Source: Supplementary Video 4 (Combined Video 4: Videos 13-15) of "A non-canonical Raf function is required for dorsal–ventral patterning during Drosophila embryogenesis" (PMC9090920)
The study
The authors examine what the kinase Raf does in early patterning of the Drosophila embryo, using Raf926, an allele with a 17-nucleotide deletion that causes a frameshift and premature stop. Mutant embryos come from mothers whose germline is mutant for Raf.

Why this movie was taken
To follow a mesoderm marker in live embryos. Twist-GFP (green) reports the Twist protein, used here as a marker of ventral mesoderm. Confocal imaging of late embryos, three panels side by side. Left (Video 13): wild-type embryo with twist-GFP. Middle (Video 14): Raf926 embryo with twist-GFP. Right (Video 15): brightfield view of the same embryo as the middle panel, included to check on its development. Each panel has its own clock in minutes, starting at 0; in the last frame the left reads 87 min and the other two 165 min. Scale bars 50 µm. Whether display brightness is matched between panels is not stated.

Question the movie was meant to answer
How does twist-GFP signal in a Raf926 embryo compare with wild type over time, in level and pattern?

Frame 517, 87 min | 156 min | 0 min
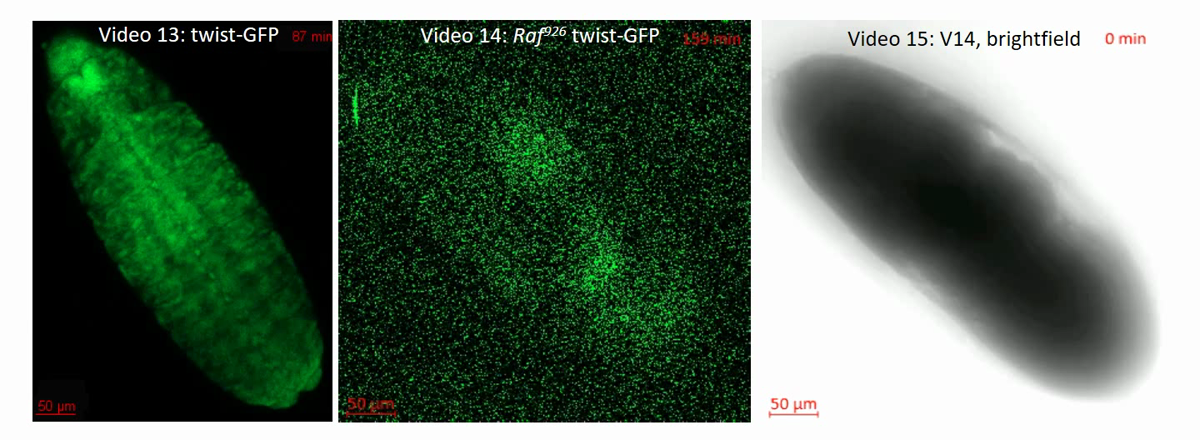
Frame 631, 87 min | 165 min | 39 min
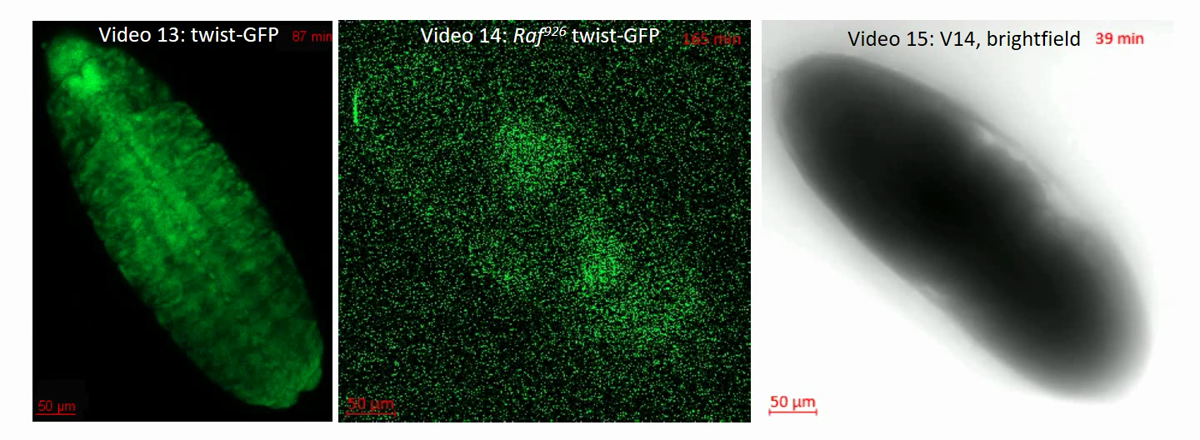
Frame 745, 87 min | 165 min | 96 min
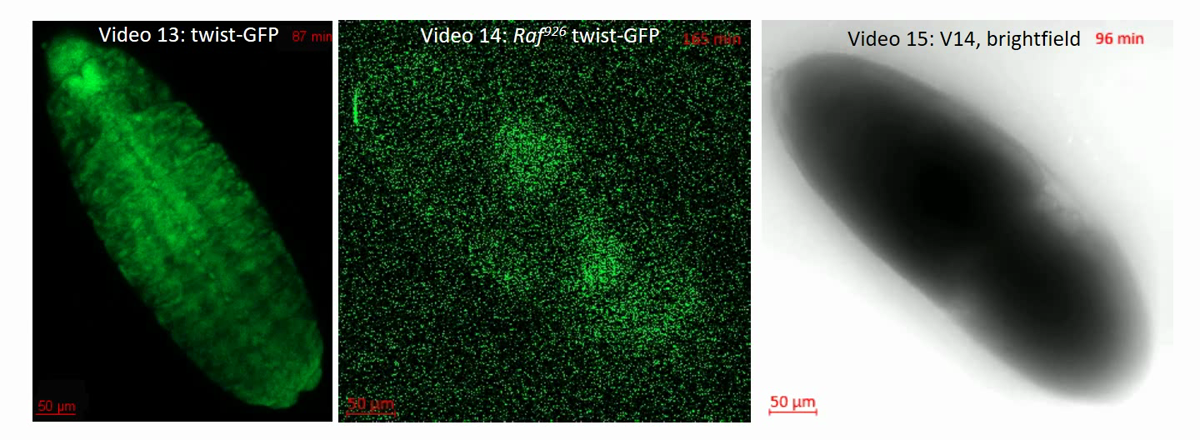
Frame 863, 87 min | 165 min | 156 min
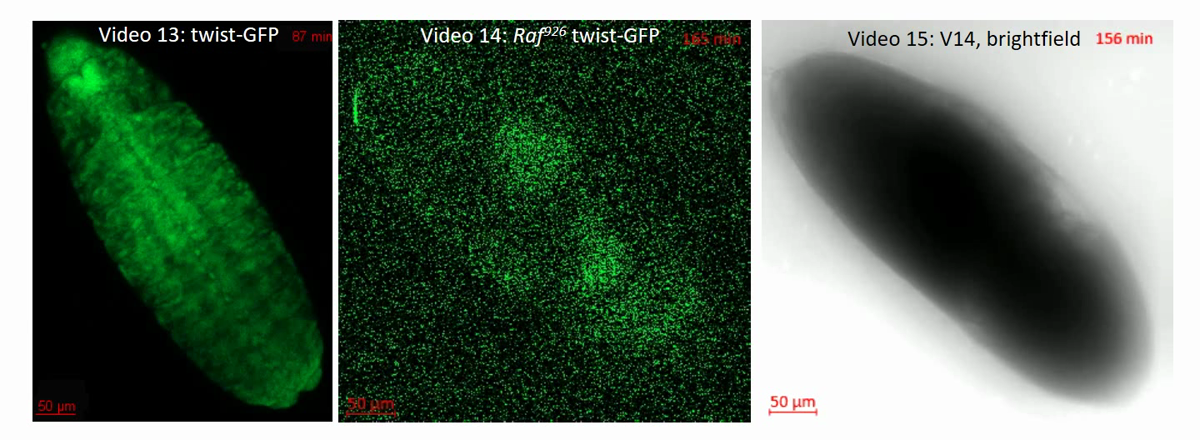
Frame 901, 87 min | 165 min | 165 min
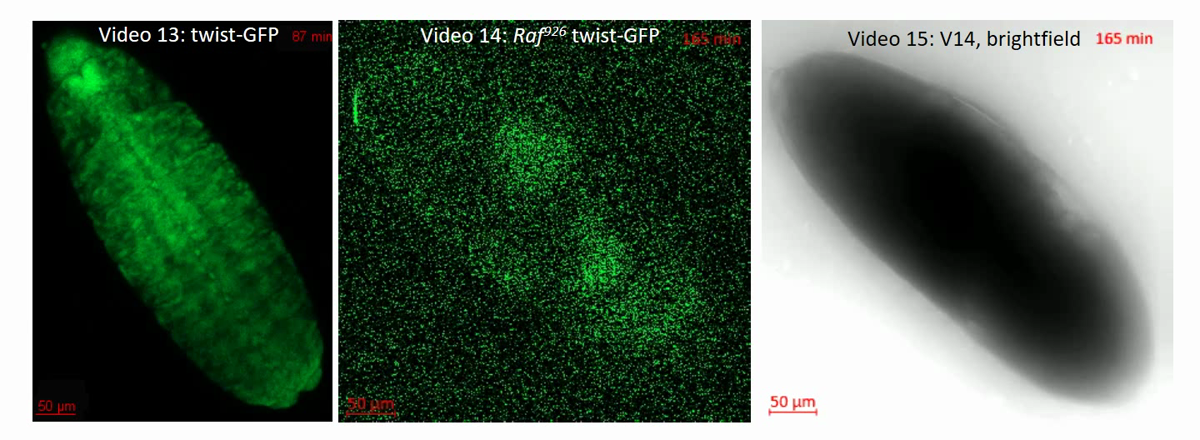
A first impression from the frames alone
A two-sided waist forms in the mutant's yolk and then relaxes. Seen: pale material deepens in the notch while a pale inlet grows from the opposite flank. The dark yolk is narrowest at about 85 to 100 min, then mostly rejoins by about 135 min. Established: normal midgut constrictions persist and multiply, and Raf acts below Torso, which terminal gut formation needs. Inference: two folds may push in at one body level and slip back because nothing anchors them, for example a buckled germ band or an unstabilised transverse furrow. A contraction of the yolk mass is another option. The background does not explain a reversible constriction.

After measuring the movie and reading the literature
Passing waist in mutant's yolk is already shown
In one fly embryo lacking maternal Raf, the dark yolk takes on a waist for about an hour and then partly smooths out, mostly because yolk gathers in front of it with little pinching; the paper's own figures show this embryo with its waist, and another mutant embryo whose notch opens and closes.

Embryos from Raf926 germlines make no ventral furrow; their ectoderm folds and twists instead. The first reader saw the yolk of one such embryo gain a two-sided waist and lose it, and asked what makes a constriction reversible.

What cannot be tested comes first. The movie is one defocused brightfield plane of one embryo, with no membrane or force marker, so cause is inferred throughout, and rolling about the long axis cannot be excluded.

The waist itself is real. The dark yolk's width falls below a smooth envelope by 6 to 10 px at the start, about 23 to 38 px between 70 and 105 min, and about 13 px at 165 min; holding dark area constant gives the same rise and fall. The inlet opens abruptly near 62 min and brightens while the embryo darkens.

Several measurements go against the original description. Both flanks are indented from the start. The neck narrows only 5 to 19%, while the yolk in front of it draws back and widens 9 to 35%. Relaxation by 135 min is about half. The outer outline shows no reversible waist, and surface texture on the two flanks drifts in opposite directions without slipping back. So 'two folds push in and slip back' is only partly supported.

Among five other Raf926 embryos scored, one shows a comparable two-sided waist (Video 19). All five show some transverse notch, cleft or neck that forms and closes, reopens or moves: Video 3, Video 6, Video 12, one-sided only, Video 16 and Video 19. The wild-type and bicoid nanos torsolike brightfield controls are younger, so absence in normal embryos of this age is untested. The width measure also responds to one-sided shading (Video 7, Video 12), so it was read together with the pictures.

The best explanation, about 65%, is the ordinary one: transverse folds compartmentalise the yolk and later reopen, as Video 6 resolves and the Figure 1F'' micrograph shows. Twisting is the main rival, about 22%, and may act together with folding.

The paper already shows most of this. Its legends speak of twisting, fusion into three sacs and yolk movements; Supplementary Figure 2 shows a notch opening and closing; Supplementary Figure 7 C'' and D'' show this very waist. It does not time or discuss it. Reversible unpatterned folds are known in cephalic-furrow mutants and in light-induced dorsal furrows. What is left is a small measurement in one embryo; interest is low.

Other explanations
1. Rolling or twisting brings existing grooves into profile: about 22% as main cause. For: the paper reports frequent twisting; the two flanks move in opposite directions along the axis, one way; one-way outline growth. Against: abrupt inlet at a nearly fixed outline. Rolling about the long axis would show in depth, so it cannot be tested in this plane.
2. Contraction of the yolk mass itself: about 10%. For: front end draws back, lobe rounds, neck nearly fixed. Against: no force measure; siblings show surface folds.
3. Normal-type midgut constriction: under 2%. The paper finds no Twist-GFP mesoderm; normal constrictions persist (established knowledge) and this one recedes.
4. Splice, scaling or darkening: about 1%. Constant-area measure, brightening inlet and no frame jump speak against it.

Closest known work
Nearest: PMC9090920 (source; passages and figures opened): same genotype and embryo, folds, sacs and yolk movements shown. Left as new: only the timing and size of this one waist, and that the neck hardly narrows.
PMC12527948 (opened, passages): btd, eve and prd mutants without a cephalic furrow make variable ectopic folds that fold and unfold faster. Same kind: unpatterned reversible buckling. Differs: genotype, head-trunk site, early stage.
PMC7717907 (opened, passages): light-induced Rho1 furrows in dorsal epithelium revert when light stops. Same: reversible ectopic furrow. Differs: imposed.
PMC12527943 and PMC9275821 (abstracts only, not opened): inter-tissue stress in fly gastrulation; muscle-driven gut constrictions, a contrast.
Searches on dorsalised embryos with transverse folds returned no paper on this exact waist.

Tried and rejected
Neck-to-rear-lobe ratio: uninformative, the neck merges with the narrow rear lobe. Movie 5 timestamps unreadable. Green channel of Video 14: too noisy. Texture tracking in the front region: returned zero with correlation 1.0, probably locked to a fixed panel edge, so not used; two earlier tracking attempts gave no output. Deficit measure on Video 7 reached 0.19 at frame 1600, where the picture shows a one-sided uneven shade around the ventral furrow and no waist; on Video 12 it reached 0.18 at one-sided notches. The number alone therefore does not identify a waist and was read with the pictures.

